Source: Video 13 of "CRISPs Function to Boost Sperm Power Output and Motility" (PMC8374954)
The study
The authors film sperm from wild-type mice and from mice lacking Crisp1, Crisp2, Crisp4 or both Crisp1 and Crisp4, some after adding recombinant CRISP1 or CRISP4 protein (1 µM), and measure how the tail beats.

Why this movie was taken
Captions exist only for Videos 1 to 12, so genotype and treatment are unsure. It may be one of the tests in which knockout sperm received a recombinant CRISP, such as CRISP1 on Crisp4 knockout sperm or the reverse. Sperm came from the cauda epididymis and were tethered by the head to a glass slide with the tail free, in TYH medium at 25°C. Dark-field imaging, no fluorescent marker: bright means scattered light. Single panel. The described set-up records at 400 frames per second, 0.325 µm per pixel (512 pixels = 166.4 µm); about half of this file's 1000 frames are repeats, so its timing is unsure. No clock or scale bar.

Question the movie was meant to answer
How does the tail of this tethered sperm beat: its shape, amplitude along the length, and regularity?

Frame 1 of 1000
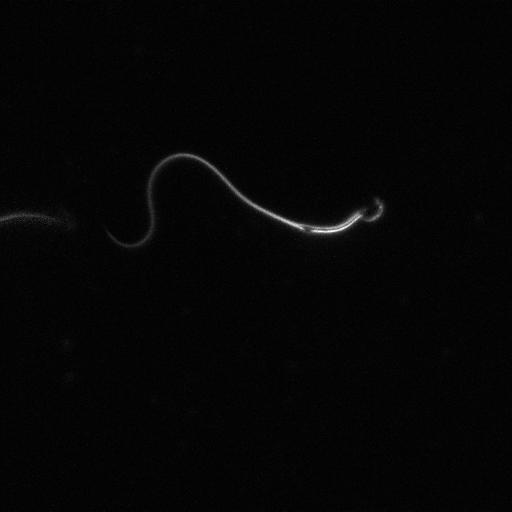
A mouse sperm is held by its hooked head, leaving the flagellum free to beat. Behind the head, the midpiece scatters light as two bright edges, probably from the mitochondrial sheath around the outer dense fibres and axoneme. It ends about 20 µm back at a small dark break that fits the annulus, where the thinner principal piece begins and tapers to a faint tip. In sperm generally, dyneins burn ATP to slide axonemal microtubules, and alternating activity on opposite sides sends bends tailward. Calcium, partly through CatSper channels in the principal piece, adjusts their size and asymmetry. CRISP1 and CRISP4 coat sperm in the epididymis, whereas CRISP2 is made in the testis; CRISP1 is reported to inhibit CatSper. The study asks how these proteins shape the beat, but this cell's genotype and treatment are unknown.

The flagellum now holds a shallow midpiece bend, a larger opposite bend in the principal piece and a tight reversal near the tip. Curvature rises distally, as expected where the outer dense fibres thin and stiffness falls. This shape suggests a travelling wave, but one frame cannot show propagation, amplitude or regularity. Part of a second tail, probably another sperm's, lies beyond the tip.

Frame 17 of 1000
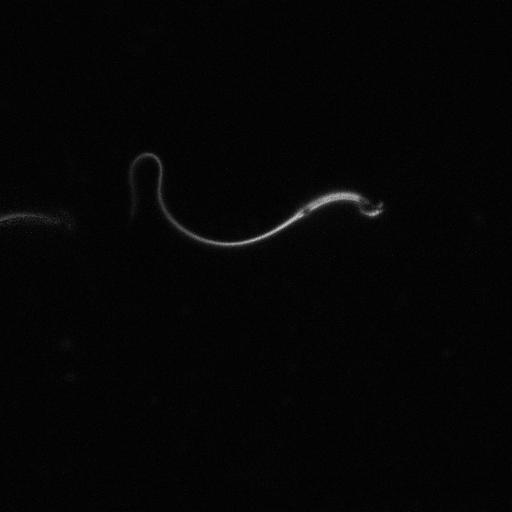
The flagellum is sending bends from head to tip, confirming the travelling wave. The bend that started in the midpiece has passed the annulus and widened into a deep curve along the principal piece, about 30 µm farther tailward. The principal-piece bend ahead of it has moved outward and tightened into a narrow hairpin, while the old tip reversal has run off the end. Tightening is consistent with the thin, compliant distal tail, though active dynein force and fluid drag also shape it.

The midpiece straightened after about ten frames, then began to curve the opposite way. Dynein activity has probably switched to the other side of the axoneme, starting a new bend near the head before the previous ones left the tail. The bend sequence looks roughly reversed, but the new midpiece bend is still young and growing, so this need not be half a beat; its length and regularity need complete cycles.

The head rocks as the midpiece swings, so the tether probably allows some pivoting. The midpiece's two sharp edges blur into a broader band, suggesting a slight roll or focus shift rather than true thickening.

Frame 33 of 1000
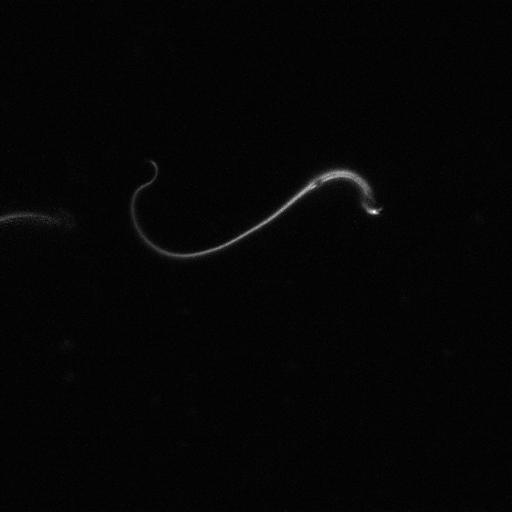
The sperm is still building the bend it started in the midpiece. The shallow midpiece curve deepens into an arch while its crest stays near the same place, and the annulus swings sideways by about 10 µm. Dyneins on one side of the axoneme are probably adding curvature here faster than the bend can pass tailward, perhaps because the outer dense fibres and mitochondrial sheath make this region stiff.

Farther along, the opposite bend keeps travelling. Its trough moves about 15 µm toward the tip, passing roughly 24 µm along the curved tail, and its leading part tightens, leaving a nearly straight stretch of principal piece behind it. The old hairpin shrinks to a small terminal hook as it runs off the end, though part of the tip may be out of focus.

The arch is still tightening about 22 frames after the midpiece passed through straight. The bend toward this side may therefore last long, making the beat asymmetric, but the opposite bend must be timed before that can be judged.

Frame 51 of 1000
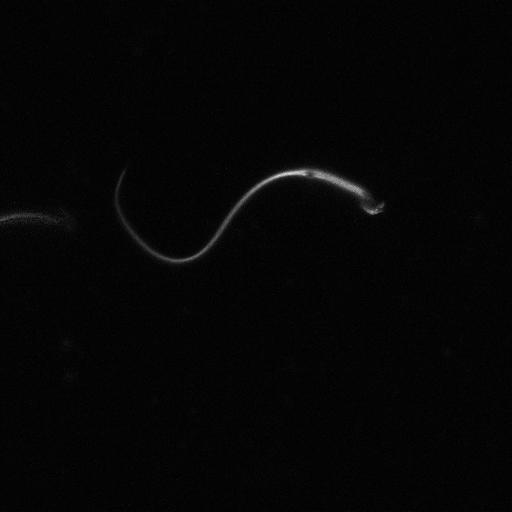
The sperm releases the bend it had held in its midpiece and passes it into the principal piece. For about ten frames the midpiece arch keeps nearly the same curvature, while the annulus creeps a few micrometres farther sideways. Its crest then moves about 14 µm tailward past the annulus and the midpiece behind it nearly straightens. One explanation is that dyneins hold the curve until strain between the microtubule doublets shuts them off, as the geometric clutch model proposes. The straightened midpiece has not yet clearly curved the other way, so the next switch is probably just beginning.

During the hold, the terminal hook unrolls and the last old bend leaves the tip, so the distal tail kept moving while the base slowed. The opposite bend moves little along the tail, but the new arch steepens the segment behind it, making a more even U than the earlier hairpin. The slow stretch is probably real, because the tip and annulus advance through it instead of freezing. This hold and release supports a longer-lasting bend on this side, although no full cycle has clearly closed.

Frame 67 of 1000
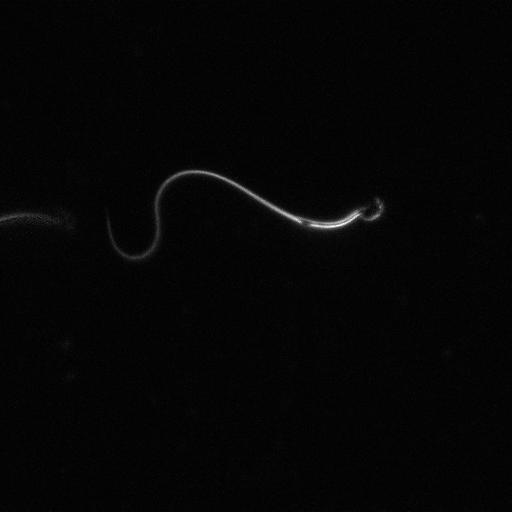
The sperm has switched its midpiece bend to the other side, so dyneins on the opposite side of the axoneme have probably taken over. The straightened midpiece began to curve back just behind the head, then deepened into a trough, carrying the annulus about 17 µm sideways and rocking the head. The released arch has meanwhile travelled roughly 35 µm along the principal piece and steepened on its tipward side, while the bend ahead of it has tightened into a narrow hairpin near the tip. Bends toward both sides therefore sharpen distally.

The bend sequence again resembles frame 1, so one beat closes in about 66 file frames. Within it, the midpiece held the arch for more than half the cycle, which supports an asymmetric beat, though repeated frames leave true durations unsure and one cycle cannot show regularity.

The midpiece's two edges sharpen again as it reverses, so its earlier blurring probably reflects a roll or out-of-plane motion linked to the beat.

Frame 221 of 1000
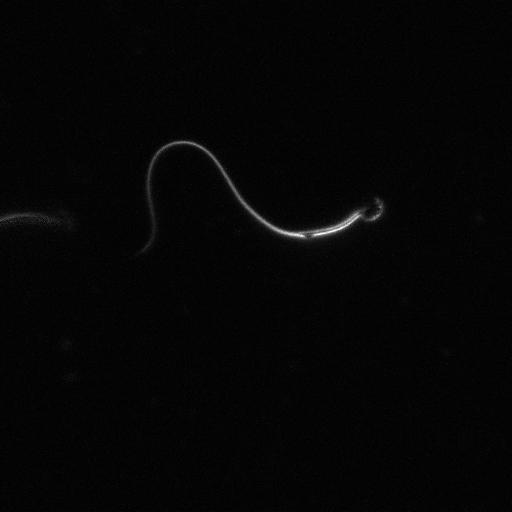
The sperm keeps repeating the same kind of beat, so its dyneins are still fuelled and switching sides, but the rhythm is not strict. The first beat after the previous note lasted about 83 file frames and the next about 67. Nearly all the difference lies in the arch, which the midpiece held for about 53 frames and then 36, while each trough lasted about 30. The arch is thus both the tighter and the longer bend, and the switch that ends it is the variable step.

The current base is only slightly later in the beat than at the previous note, yet the principal piece differs: its crest reaches about 3 µm farther sideways than one beat earlier, without the shoulder it had then. Sideways travel grows from roughly 22 µm at the annulus to about 35 µm at single points on the distal tail, as bends leave the stiff midpiece.

The midpiece edges again blur during the arch, even when it is nearly still, and sharpen in the trough, supporting a roll or out-of-plane bend in each beat. Nothing here identifies genotype or treatment.

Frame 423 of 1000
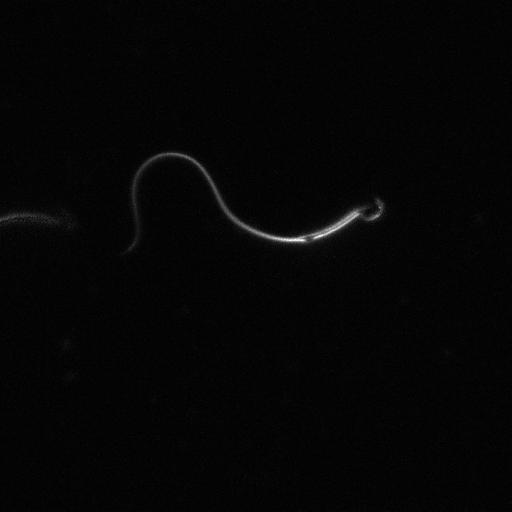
The sperm keeps the same asymmetric beat, so its dyneins are probably still well supplied with ATP and switching sides at a steadier pace. About three beats have passed since the previous note, lasting about 71, 63 and 65 file frames. The annulus still swings a little over 20 µm and the distal tail almost 40 µm from outermost crest to outermost trough, and the midpiece arch remains tighter than its opposing trough. Nothing suggests a shift toward the larger, more lopsided bends of hyperactivation.

The main difference is a principal-piece crest about 4 µm less extended sideways than at a similar phase before. With the full distal range preserved, this does not look like weakening.

The midpiece again slows near full arch, then quickly releases the bend and reverses, and the tip unrolls during that slow stretch. The arch lasts about 37 to 40 frames of each beat and the trough about 26 to 31, so the base spends more of its time bent toward the arch side. This fits a slower dynein switch on that side.

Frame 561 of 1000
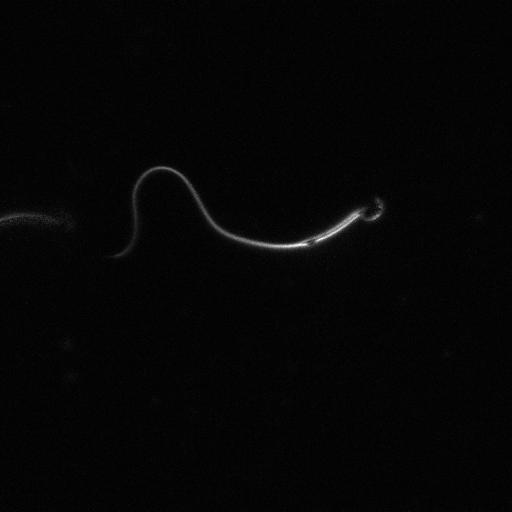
The sperm keeps the same asymmetric beat, so its dyneins probably still have ample ATP, but their switching is less punctual. Two beats passed, the first about 62 file frames and the second about 75. The arch accounts for the difference: the midpiece held it about 30 frames and then 47, while the trough lasted about 33 and then 29. The timing of release from the arch therefore seems to set the length of each beat.

In the longer beat the base slows at full arch while the tip unrolls, then reverses quickly, with the annulus still swinging a little over 20 µm. The principal-piece crest reaches about 5 µm less far sideways than before, although it has travelled slightly farther tailward. The base has shifted too: the annulus now goes 2 to 4 µm farther toward the trough side, and in the trough the head sits about 10 to 20° turned in the same direction. The sperm has therefore probably pivoted a little on its tether, tilting the whole beat. The distal range stays near 40 µm, so the lower crest is not weakening.

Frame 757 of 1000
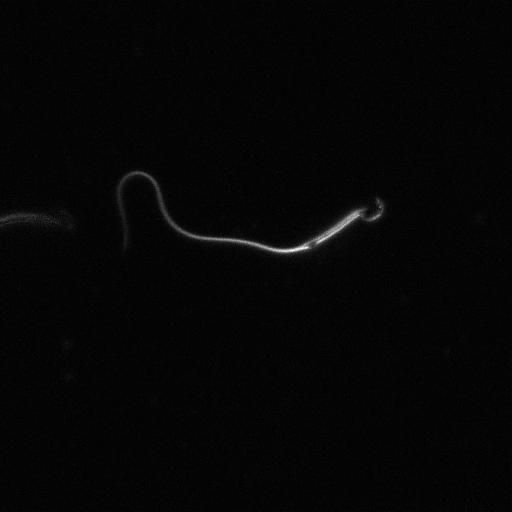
The sperm still drives the same asymmetric beat at undiminished distal range, but its dynein switching varies from one beat to the next. About three beats have passed, lasting about 69, 63 and 63 file frames. The midpiece reached full arch without an obvious pause in the latest one, holding the arch only about 30 frames compared with 38 two beats earlier, so an early release shortened the arch without shortening the trough.

The shape also varies. One beat ago the trough behind the principal-piece crest was a single smooth curve. It is now split into a bend just past the annulus and another near the crest, with an almost straight, slightly counter-curved shoulder between them. A milder shoulder appeared two beats ago, so the tail does this from time to time. It may reflect uneven dynein activation along the axoneme, but elastic recoil and drag could also produce it.

The crest falls about 4 µm short of the previous beat's. The arch released early also carried the annulus about 3 µm less far, so this crest may have started small. The centre of the annulus swing has moved about 4 µm toward the trough side over these beats, so the tilt of the whole beat continues as well.

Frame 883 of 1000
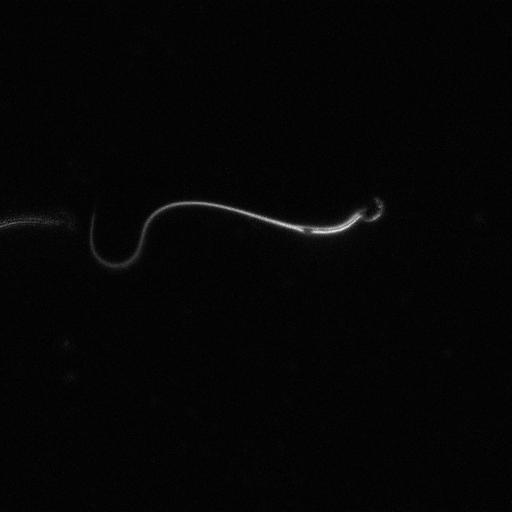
The sperm keeps its amplitude while the timing between base and tail slips, so its dyneins probably remain well powered but do not switch in one fixed sequence along the flagellum. About two beats have passed, each near 70 file frames, slower than the previous two, mainly because the midpiece again held its arch for about 40 frames. The annulus swings about 24 µm and the outermost reaches of the distal tail lie about 40 µm apart.

The trough split by a shoulder at the previous note was nearly smooth one beat later, so that distortion was transient; a fainter one appeared around full midpiece arch.

The base has now reversed at nearly the same phase as one beat ago, but the tail lags: the older distal bend is still a full U about 13 µm farther from the tip, and the new principal-piece crest, at the same place along the tail, sits about 7 µm less far sideways. Perhaps the midpiece switched before the released arch had fully grown. The centre of the annulus swing has also moved a few micrometres toward the trough side, so part of the shortfall may be tilt of the whole beat. That crest may still grow as it travels, so this does not show weakening.

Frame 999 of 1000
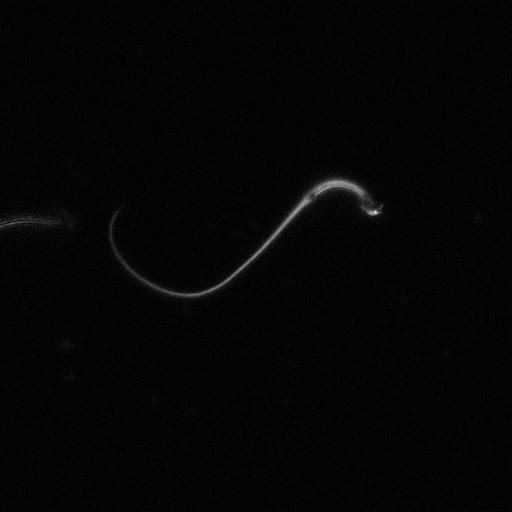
The sperm ends the movie with the same asymmetric beat, its dyneins probably still well powered. It repeated the full midpiece arch after about 68 file frames, with the annulus swinging 20 µm and the distal tail still about 40 µm between its outermost crest and trough. The base again switches quickly and then stalls: the midpiece bends from straight into an arch within roughly 12 frames, then holds its curvature for about eight while the terminal hook unrolls, before deepening slightly at the end.

The small principal-piece crest of the previous note moved about 7 µm farther sideways as it travelled, so a small young crest can still grow. The next crest nevertheless peaked about 8 µm lower, and the trough ahead of it reached farther to the other side than the trough before. The whole beat has therefore tilted toward the trough side, with its range kept. Shape still varies between beats: one beat ago the trough carried a shoulder at full arch, whereas now it is a smooth, broad curve. A shoulder did form as the midpiece straightened this time but soon vanished.

The head's hook looks open in the trough and compact in the arch, suggesting that it rolls or tilts with the midpiece. The CRISP genotype and treatment remain unresolved.

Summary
This mouse sperm's flagellum drives bends tailward along a head-tethered tail. Dyneins probably slide microtubules on alternating sides of the axoneme, while the dense fibres and mitochondrial sheath stiffen the midpiece. By frame 17 the first midpiece bend had passed the annulus. By frame 51 the opposite arch was released, and by frame 67 the midpiece had reversed, closing the first cycle.

The midpiece completes 14 cycles, averaging 69 file frames and ranging from about 62 to 83. It stays in the arch for about 38 frames per cycle (30 to 53) and in the trough for about 30 (25 to 35). Activity persists to frame 999, so ATP supply probably stays sufficient. The annulus swings about 22 µm and single points on the distal tail about 35 µm. From about frame 480 the whole beat tilts toward the trough side, without losing range. Every second file frame is a new image, so repeats probably did not create these differences.

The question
The movie answers this largely, except for frequency. The tail makes a tailward travelling wave, about 110 µm long, alternating between a tighter, longer midpiece arch (frame 999) and a shallower, shorter trough (frames 1 and 221). Bends toward both sides sharpen distally, those released from the arch most (hairpin, frame 757). Averaged over time, the midpiece is bent toward the arch and the principal piece slightly the other way. If the head's bright curved outline marks its hook, this is the anti-hook midpiece and pro-hook principal piece reported in most tethered mouse sperm (PMC8159377).

The rhythm is sustained but only moderately regular. Most variation in cycle length comes from the arch, and principal-piece shape varies at similar phases (frame 1 against 221, and the shoulder at 757). The sperm of Video 12, a knockout given CRISP4, varies about as much. Frequency in hertz cannot be fixed: the stated frequencies of the captioned movies give no consistent conversion from file frames. Any CRISP effect is also open, because genotype and treatment are unsure and one sperm has no matched control.

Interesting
1. The centre of the annulus swing moves about 9 µm toward the trough side by the end, at arch and trough alike. The head itself turns by roughly 10 to 20° the same way, while the midpiece's arch bias does not grow. The sperm probably pivots on its tether rather than gaining asymmetry through calcium. The shift is fairly certain, its cause moderately so; calcium imaging with tracking of head angle would test it.

2. The midpiece slows into the arch, sometimes nearly stopping while the tip unrolls (frames 33 to 43 and 985 to 993), and varies most in how long it stays there. The trough's duration is steadier. Dynein switching may therefore be less tightly controlled on one side. I am fairly sure of the difference and unsure of the mechanism; demembranated sperm at controlled ATP and calcium would test it.

3. The midpiece looks dimmer, blurred and about 30% broader in the arch, and the head's hook compact, but its edges and hook reopen in the trough. The sperm probably rolls or bends out of plane each beat, although focus could contribute; in a similar tethered set-up out-of-plane excursions appeared to stay below 2 µm (PMC8159377). I am moderately sure; high-speed three-dimensional holography would test it.

